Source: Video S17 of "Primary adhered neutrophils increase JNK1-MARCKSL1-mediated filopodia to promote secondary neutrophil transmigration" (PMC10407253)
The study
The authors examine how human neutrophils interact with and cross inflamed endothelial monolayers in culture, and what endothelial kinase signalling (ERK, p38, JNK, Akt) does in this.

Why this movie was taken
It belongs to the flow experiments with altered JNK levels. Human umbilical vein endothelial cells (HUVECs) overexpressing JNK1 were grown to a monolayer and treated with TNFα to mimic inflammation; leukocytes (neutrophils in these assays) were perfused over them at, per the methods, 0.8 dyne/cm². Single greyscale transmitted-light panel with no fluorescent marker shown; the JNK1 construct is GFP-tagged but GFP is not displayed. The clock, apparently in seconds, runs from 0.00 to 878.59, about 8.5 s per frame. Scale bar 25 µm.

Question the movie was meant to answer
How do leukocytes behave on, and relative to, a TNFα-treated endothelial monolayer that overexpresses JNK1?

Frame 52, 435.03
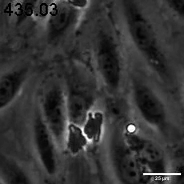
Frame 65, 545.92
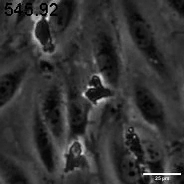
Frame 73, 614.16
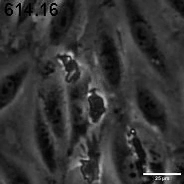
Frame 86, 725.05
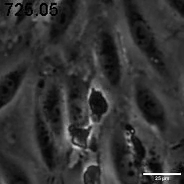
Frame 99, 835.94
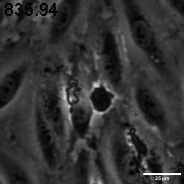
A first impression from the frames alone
Crossers leave a pale, sharp-edged strip behind them and later crawl back along it. Seen: when the right cell of the touching pair moves away (frames 59-71), a paler strip with fairly straight edges remains behind it. A similar pale block lies above the follower at frames 89-95 after it moves down, and another below it at frames 98-104. A pale cone is already visible at frames 51-53. The strip lasts tens of seconds, longer than a halo attached to the cell edge should, and crossers re-enter it (frames 71-83). Inference: a crosser may unzip endothelium from its substrate and leave a temporary tunnel that makes the same ground easier to travel again. That could explain the shuttling and the brief single file better than chemical attraction. The notes treat the pale band only as squeezed endothelium or merged halos.

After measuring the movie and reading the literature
Crossing neutrophils widen a seam and reuse it
In one clear case, after white blood cells squeezed along the seam between two blood-vessel lining cells, a pale sharp-edged strip stayed behind for about two minutes and a cell moved back into it, which fits published reports of leukocytes opening a path that is then reused.

The general claim, that crossers leave a pale strip, does not hold here: a lasting strip was clear in 1 of 6 corridor episodes, absent in 2 and unresolved in 3. Two tests the claim needs could not be run: preference for paled ground over random paths (about three cells) and whether endothelium is lifted or parted (no height signal).

The one clear strip is real. Early on, the ground between the two central nuclei is an even grey crossed by a thin dark line that looks like a border between endothelial cells. After crossers worked along it and the right one moved up, a band about 8 um wide remained, reading 60-64 where it was 50-53, with ground to its right at 45-47. It kept its place and width for about 130 s. At 10-17 um from the crossers it was still about 11 grey levels above its starting value, while isolated crossers gave 2 to 5. Part of it is nonetheless halo: the excess fell with distance in 10 of 11 frames, and the left rim brightens beside a darkened nuclear region whose own halo was not modelled.

Elsewhere the evidence is mixed or negative. Ground far from cells after the first crosser was near baseline in frames 40-43, and so was the upper block after the first descent. Of four spots vacated by upper-left crossers, one was slightly paler. The return journeys are seen, but the first descent preceded the strip and a cell later left sideways.

A similar strip was found in 2 of 4 other flow movies, one event each and without a halo control: weakly in mmc16 (JNK1), where the rim was already pale, and more clearly in mmc17 (JNK2). Single crops of mmc11 and mmc15 showed none. No dependence on JNK can be judged.

The best reading of the clear case is that neutrophils parted two endothelial cells along their seam. This mechanism is inferred. A roofed tunnel and a combined halo remain possible.

Figures 1, 4 and 6 and the passages read do not report such a strip; Figure 1I-J shows second-wave cells near first-wave sites. The biology is in print: in PMC3634075 the first neutrophil opens a gap and followers cross faster; in PMC5810271 leading T cells widen the space below endothelium, followers move faster and adhesions recover within 2 min; PMC8167051 reports frequent turns below endothelium, enough for shuttling. What remains new is at most one label-free example.

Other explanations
1. Subendothelial tunnel with roof intact (first reader's idea), about 20%. For: crossers are phase-dark, as cells below endothelium are; leading T cells widen subendothelial space. Against: strip lies on the border line with a step edge; most vacated spots elsewhere did not pale; neutrophils are reported to leave focal adhesions intact. No test here separates it from 'seam pulled apart'.
2. Halo of crossers plus darker left nuclear region, about 18%. For: excess falls with distance in 10 of 11 frames; left rim brightest; nuclear halo was not modelled. Against: excess of about +11 at 10-17 um where isolated crossers give +2 to +5; step on the side away from the nucleus; stable band.
3. Pre-existing or spontaneous TNF-alpha gap, about 7%. For: pale gaps without crossers occur in mmc15 and mmc17. Against: within 1.1 of baseline before leukocytes (flash frames 10 and 12 apart).
Chemical attraction is neither excluded nor needed.

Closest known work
Nearest: PMC3634075 (opened). Phase contrast of human neutrophils on TNF-alpha HUVECs: the first neutrophil opens a gap, later ones through the same path cross faster, VE-cadherin gaps typically close within several minutes. Same: cells, stimulus, lasting opening, re-use. Differs: about crossing through a hole, not shuttling afterwards.
PMC5810271 (opened): T cells below endothelium share pathways set by undetached focal adhesions; leading cells widen the space, following cells move faster, adhesion areas recover within 2 min. Same: the temporary-tunnel idea and time scale. Differs: T cells, IRM.
PMC8167051 (opened; same laboratory): neutrophils below endothelium turn repeatedly and go around intact focal adhesions.
PMC12454053 and PMC5031128 (opened in part): gap opening and closure. PMC8437435 and PMC9827561: search listing only.
Left as new: at most a label-free view, one clear event, of a slot vacated and re-entered after crossing.

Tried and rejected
My first report said three side spots did not pale; a fourth (41,38) had been left out and is slightly paler. The undistanced strip average after the first crosser was +9 to +16, against my reading; distance-resolved values put that within crosser halo range except frame 39. The a check mask includes some endothelial dark areas, so its strip distances at frames 61-104 are understated and not used as a halo test. The automatic visited/never-visited test showed no paling overall, visited ground being darker in most frames; its mask missed crossers and marked nuclear edges, and it was not validated on the visible strip, so it does not count, but nothing at population level supports the claim. Tip distances in a check were dropped. Path preference against random paths could not be run with about three cells.

